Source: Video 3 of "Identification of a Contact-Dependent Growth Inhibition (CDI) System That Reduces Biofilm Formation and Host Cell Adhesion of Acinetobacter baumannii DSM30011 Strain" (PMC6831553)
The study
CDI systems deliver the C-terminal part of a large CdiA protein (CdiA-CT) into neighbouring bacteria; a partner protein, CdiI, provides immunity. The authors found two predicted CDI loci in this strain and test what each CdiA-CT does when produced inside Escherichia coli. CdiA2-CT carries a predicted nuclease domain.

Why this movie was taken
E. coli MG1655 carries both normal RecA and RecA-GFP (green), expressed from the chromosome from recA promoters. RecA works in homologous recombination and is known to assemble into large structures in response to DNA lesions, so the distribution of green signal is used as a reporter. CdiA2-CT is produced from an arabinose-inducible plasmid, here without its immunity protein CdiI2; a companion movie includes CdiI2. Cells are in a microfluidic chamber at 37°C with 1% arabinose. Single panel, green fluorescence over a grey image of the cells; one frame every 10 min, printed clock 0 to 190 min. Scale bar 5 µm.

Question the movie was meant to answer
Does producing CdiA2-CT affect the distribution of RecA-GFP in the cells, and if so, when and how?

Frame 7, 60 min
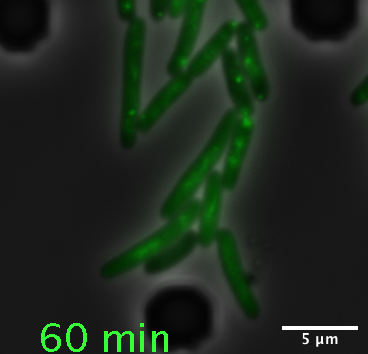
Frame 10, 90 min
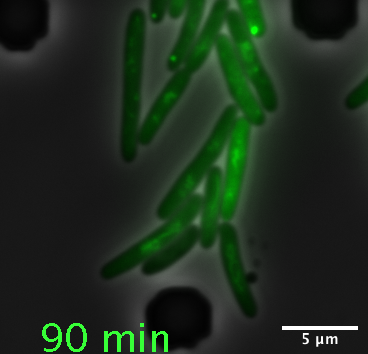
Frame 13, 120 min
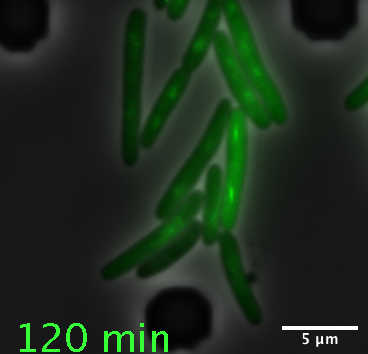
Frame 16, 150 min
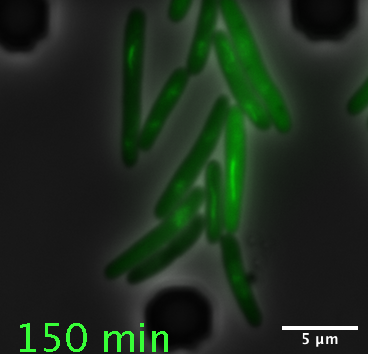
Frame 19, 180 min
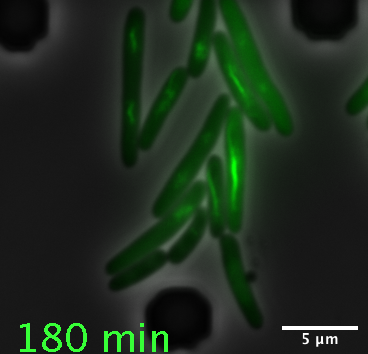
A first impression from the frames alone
Two streaks, one in each cell half, give way to a single midcell bundle. Frames: two streaks are present at 100-120 min. The upper one disperses by 130 min and one reappears there at 140 min as the lower weakens. A single midcell bundle of about 2.5 µm is present at 150 min. Established: RecA bundles have been proposed to bring a broken locus to its sister. Inference: this may be a pairing attempt between two chromosome copies or nucleoids, with RecA drawn from both halves into the space between. Unrelated assembly on a new break is an equally open alternative at 10 min sampling.

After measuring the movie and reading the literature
Two RecA streaks replaced by one midcell bundle
In one E. coli cell making a DNA-damaging toxin, two small RecA streaks moved apart and weakened, and ten minutes later a single RecA bundle lay at midcell and then grew while the loose RecA signal fell; no streaks were seen meeting.

The tests that would decide this, imaging within the 140-150 min gap and a DNA or locus label in the same cell, cannot be run from this movie. What follows is one cell, 1 of 3 long cells profiled.

CdiA2-CT damages the E. coli chromosome and RecA-GFP reports the response. The first reader saw two streaks in the brightest cell give way to a midcell bundle and suggested a pairing attempt. The sequence is real: peaks at 0.27 and 0.66 of cell length at 100 min, a faded upper streak at 130, a bright upper and weak lower streak at 140, and one peak near 0.48, 2.5 µm long, at 150. Drift is below a pixel. Focus is worst at 150 min and recovers at 160, so it did not create the bundle but may exaggerate its jump.

The pairing reading is not supported. The streaks move apart, 2.9 to 5.3 µm, before the bundle is seen. At 140 min the middle third has almost no excess signal, and profiles at 130/140 and 140/150 do not correlate. Excess rises from 2579 to 32140 between 140 and 190 min while total green stays similar and the diffuse base falls about a fifth. This suggests recruitment from dispersed RecA; the falling threshold inflates the rise and probable clipping at 170-190 min hides part of it. Fast travel or joining within one interval is not excluded.

The two other long cells differ: one keeps a streak in each half, and one has a streak shifting from quarter to middle and back, showing that streaks can move. Thin streaks are commoner here (2.92 per 100 µm²) than with immunity (0.24) or in CdiA1-CT movies (0.07, 0.93). The controls do contain foci and some bright bodies, and a first, less strict detector gave Movie 8 a value as high as Movie 3.

The midcell position is unexplained. The paper reports nucleoids dense at midcell or diffuse, and Movie 1 shows compact masses in other cells; this was not counted.

Figure 3 at 160 min includes this cell group, with the bundle unmarked, and the paper reports bundles but not the sequence. Late maturation of bundles from a cytosolic pool is known (PMC6363387), and thick, long-lived bundles and midcell meeting of loci are discussed in PMC8443446. Only the order of events in one cell is left, a case of known bundle turnover and growth.

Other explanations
1. Convergence or fusion of the streaks as a pairing attempt (first reader): about 10 %. For: sister loci meet at midcell within minutes after a break (PMC8443446), fast enough for one gap. Against: divergence up to 140 min, and the streaks' peak excess is about 13 % of the final bundle (4169 against 32140, with the threshold limit above). The reader's own refutation, a bundle nucleating alone after both streaks vanish, is only partly met: both were still visible at 140 min.
2. A merged midcell nucleoid sets where the bundle forms: about 20 %; compatible with the favoured account. For: the source reports nucleoids dense at midcell or diffuse after 60 min; compact HU masses at about 120-160 min in Movie 1; midcell compaction in PMC12462666. Against: in Movie 1 many cells are diffuse and some have two or more masses; no cell has both labels; not counted.
3. One streak slid or stretched to midcell: about 10 %. For: 1 of the 3 long cells has a streak that shifts by this kind of distance. Against: the lower streak was weak and near the pole at 140 min; the upper was bright but near the other pole.
4. Artefact of focus, drift or scaling: below 3 % for existence of the bundle, moderate for its measured growth.
5. RecA-GFP bundle not on DNA, for example at the membrane: not excluded, overlaps with the favoured account.

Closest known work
Nearest opened: PMC6363387 (passages): after damage, cytosolic RecA nucleates early complexes that mature into bundles at later times. Same: late bundles, diffuse pool as source. Differs: damage source, and the passages read do not follow two streaks to one. Left as new: only the time order in one toxin-producing cell.
PMC8443446 (passages): sister loci meet at midcell after a break; thin, minutes-long filaments contrasted with thick bundles lasting tens of minutes. Differs: single repairable break with labelled loci.
PMC6028544 (passages): replication-dependent break gives a short central focus, no bundle; it summarises Lesterlin 2014 (mean 47 min to pairing, 17 min more to disassembly).
Lesterlin 2014, PMC3925069: could not be opened; it is the origin of the bundle-pairing idea and may show similar sequences.
PMC12462666 (passages): RecA- and RecN-dependent midcell DNA compaction, ciprofloxacin.
PMC10714372 (passages): elongated RecA structures in mitomycin-treated recN mutants.

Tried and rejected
Convergence before 140 min: rejected, streaks separate. Two streaks simply adding up to the bundle: disfavoured by the signal budget, with threshold and clipping limits. Drift, or focus as origin: rejected. General two-to-one rule: not supported, 1 of 3 long cells. First detector also marked crop edges and constricting cells and gave control densities as high as Movie 3 (Movie 8 3.18 against 3.11); the border-excluded, width-limited version was chosen after seeing this, so the contrast is not blind. Earlier statement that bundle peaks are unclipped is withdrawn for 170-190 min. Movies 2, 5, 7 (HU) unopened. Searches 14-16, 28-30, 37 cover only open papers and found no such sequence.

